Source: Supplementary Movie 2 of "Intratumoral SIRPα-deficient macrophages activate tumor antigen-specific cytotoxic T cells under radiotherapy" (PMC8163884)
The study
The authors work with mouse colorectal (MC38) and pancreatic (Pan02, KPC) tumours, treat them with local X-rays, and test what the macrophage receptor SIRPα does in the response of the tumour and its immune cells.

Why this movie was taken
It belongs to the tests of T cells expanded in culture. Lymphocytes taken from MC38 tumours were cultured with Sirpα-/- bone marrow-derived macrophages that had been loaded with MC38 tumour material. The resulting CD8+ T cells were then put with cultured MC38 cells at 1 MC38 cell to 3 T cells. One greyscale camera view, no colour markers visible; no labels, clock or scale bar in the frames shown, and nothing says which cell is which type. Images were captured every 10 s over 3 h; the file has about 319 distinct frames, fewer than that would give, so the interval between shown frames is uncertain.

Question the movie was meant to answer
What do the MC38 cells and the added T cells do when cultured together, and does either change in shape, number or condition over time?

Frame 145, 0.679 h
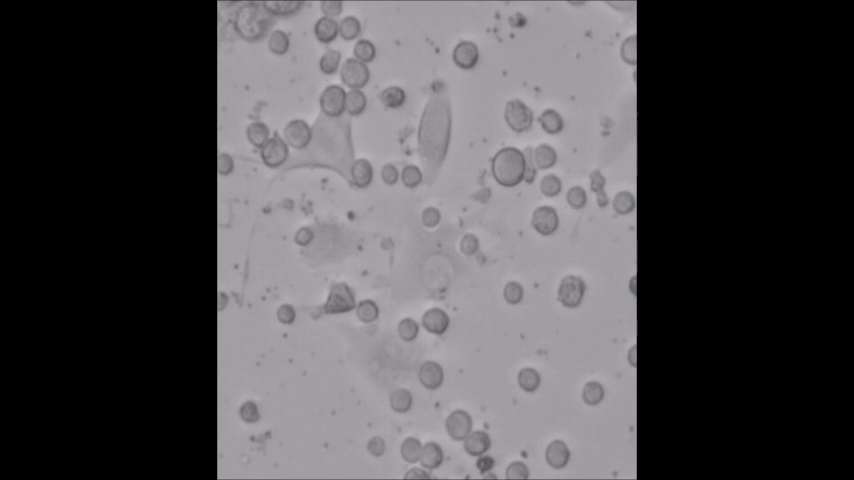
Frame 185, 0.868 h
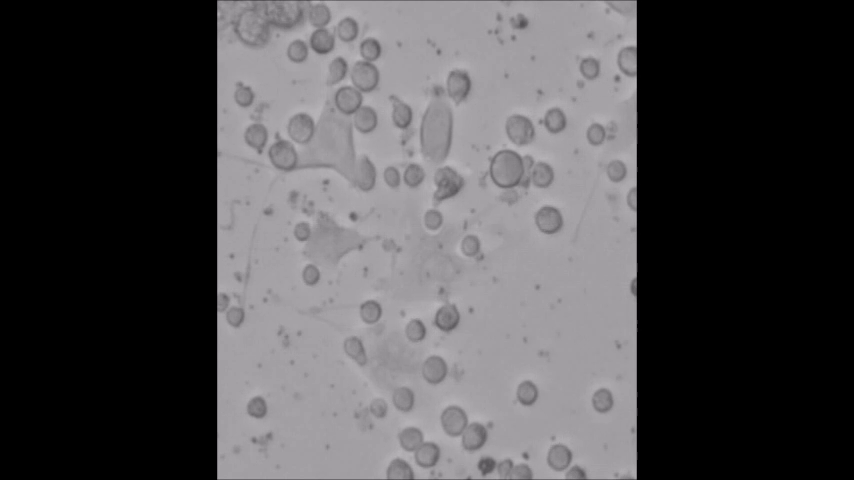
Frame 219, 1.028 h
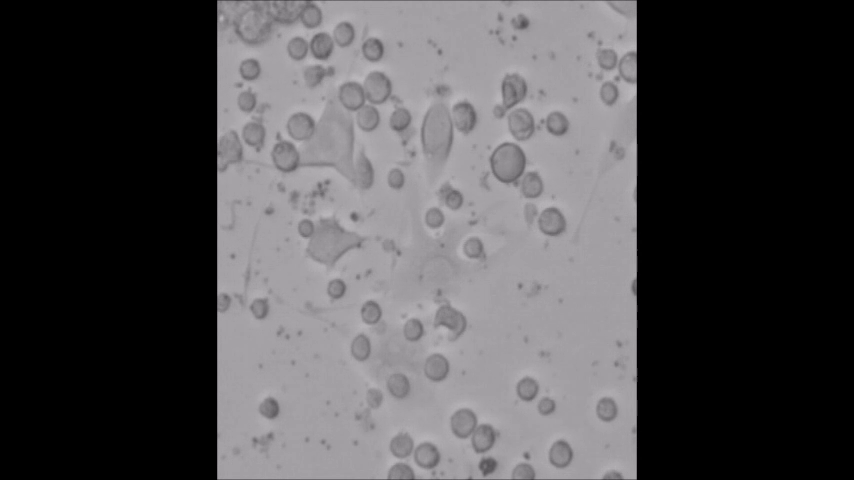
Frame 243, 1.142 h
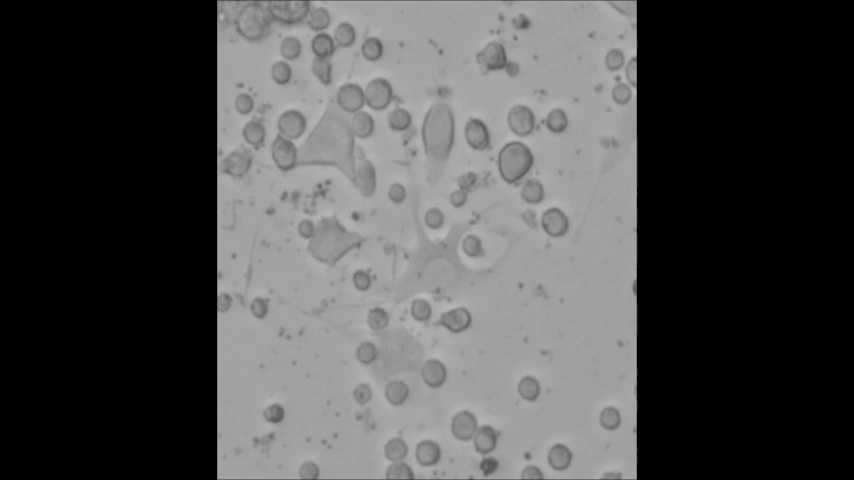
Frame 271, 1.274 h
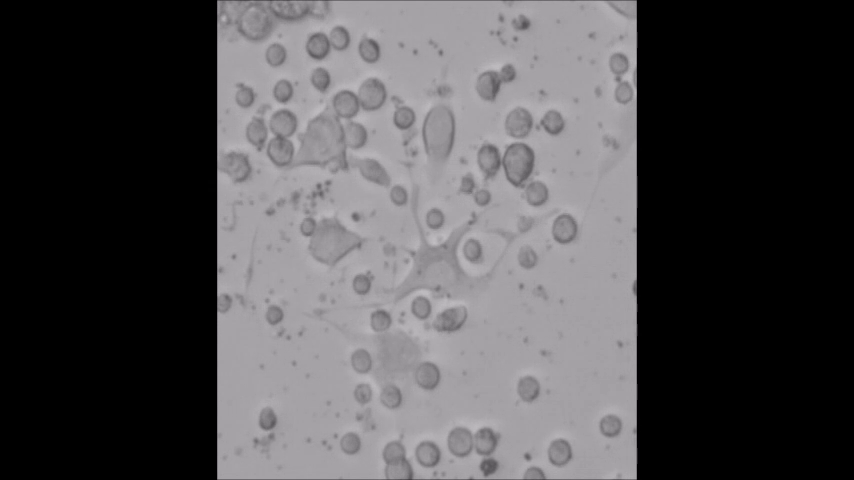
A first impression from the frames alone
A round neighbour flattens onto the branched cell and lets go just as that cell contracts. Seen: a round cell sits at this corner for most of the first 0.7 h. From about 0.77 to 0.87 h it stretches along the corner and loses its dark round outline, and it stays elongated through 1.198 h. Between 1.250 and 1.274 h the branched cell contracts, and this neighbour is then tapered and clear of the edge. Established: T cells flatten on a target when they form a synapse, and release is known to be linked to target contraction and caspase activity. Inference: this is the most synapse-like contact in the movie, with a change in the T cell before the target responds and release at the response. The target could instead have pulled away passively, and other neighbours were also touching it.

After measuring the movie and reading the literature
Small cell stretches beside a collapsing tumour cell
In a dish of killer T cells and colon-cancer cells, one small round cell stretches out beside a branched cancer cell for about half an hour and separates when that cell shrinks and blisters, but the unlabelled movie cannot tell whether the stretched cell did the killing or was just one of at least five cells there.

The deciding tests, labels for T cells, granules and target injury, cannot be run on this footage, and a blinded count of flat against round contacts was not made. What follows is one cell, one collapse.

A round small cell rests at the arm of the branched tumour cell for about three quarters of an hour. From frames 165-185 it elongates and pales; aspect ratio goes from about 1.2 to about 2. Drift is too small to cause this. The pale rim alone means little: another neighbour and a control cell also vary. The target then collapses, with image change rising several-fold at frames 269-281 as it blebs.

Clear separation comes at 269-271, as the first reader reported. A gap on the upper edge near frame 239 is no clean early release, because a similar gap had come and gone and the lower edge stayed close. The tumour cell's arm frays while the neighbour is still, and a thin bridge persists until about 279-281. The neighbour keeps its tapered shape for about 15 minutes, moves toward the shrunken cell and is round by frame 425. That fits a crawling lymphocyte, without showing that it was harmless.

Two points count for the first reader. A cell that is probably the same one then lies against the next target, which blurs soon after. And 2 of 4 other deaths viewed in this movie followed contact by an elongated or irregular cell. Against: at least four other cells touched or flanked the branched cell and stayed round, and 3 of 3 deaths viewed in the other two movies had no such flattened neighbour. Flattening is not seen before every death; whether it predicts death is untested.

The paper uses the movies to illustrate rapid killing and plots bulk death; text searches of the supplements found no contact analysis. The behaviour is of a known kind: work on additive killing scores T-cell spreading or polarisation on targets, with several T cells per death and continued engagement of the corpse. Only the exact order in this one event is left as new. It is ordinary-looking and undecided: a stretched neighbour separates as its target collapses, with cause unknown.

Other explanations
1. N forms a lytic synapse, with release at the target response: about 28%. FOR (1 of 1 event): shape change before death, clear separation at 269-271, the possible second target at 345-417, and 2 of 4 other Movie 2 deaths preceded by contact of an elongated or irregular cell (frames 371-401; frames 345-391, a check, probably N again). Spreading or polarisation is an accepted sign of conjugation (PMC8410835). AGAINST: bridge after contraction, N moves toward the mass, at least 4 other neighbours, 3 of 3 deaths in the other movies without it, no marker.
2. N is a leftover macrophage or other non-CD8 cell: about 8%. FOR: pale spread shape, joins debris, macrophages used in expansion. AGAINST: lymphocyte-like size, rounds again, expanded cells over 95% Tc.
3. N is damaged: about 3%. AGAINST: it keeps moving and regains a dark outline.
4. Focus or compression artefact: about 3%. FOR: A and the control cell also vary in rim darkness. AGAINST: the shape change is large and coherent over many frames.

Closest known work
Nearest: PMC8410835 (passages opened), additive cytotoxicity. Same: CD8 T cells on adherent tumour targets; conjugation scored by slowing and by 'spreading on or polarization towards the target cell surface'; contacts of minutes to hours, 1.8 ± 1.5 h from binding to death; usually several T cells per death; continued engagement with the dead cell. Differs: labelled cells, calcium and apoptosis readouts, many events. Left as new: only the precise order of one neighbour's elongation and separation around one target's contraction.
PMC13670589 (passages opened): rounding taken as death commitment and T-cell dissociation modelled; no flattening in passages read.
PMC4011687 (passages opened): motility and killing of skin cells; no matching result in passages read.
PMC5520949 (opened): no match to the shape or detachment words.
PMC7614748 (not opened; abstract opening only): ectosome budding as a disengagement route.
Caspase-linked release of killer cells is known to me from memory; checks did not return that paper, so it is a lead only.

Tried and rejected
An earlier draft held that N released 8.5 min before contraction; this is withdrawn because the upper gap had opened and closed before (197-209) and the lower interface stayed dark to 269. It also held that other Movie 2 deaths lacked such a neighbour; narrowed, since 2 of 4 had an elongated or irregular contact. Watershed outlines at 191-251 and 271 leaked. Global phase correlation drifted with moving cells, so only step sizes were used. Field-wide aspect ratios omit cells touching targets and so cannot test whether flattened contacts predict death.

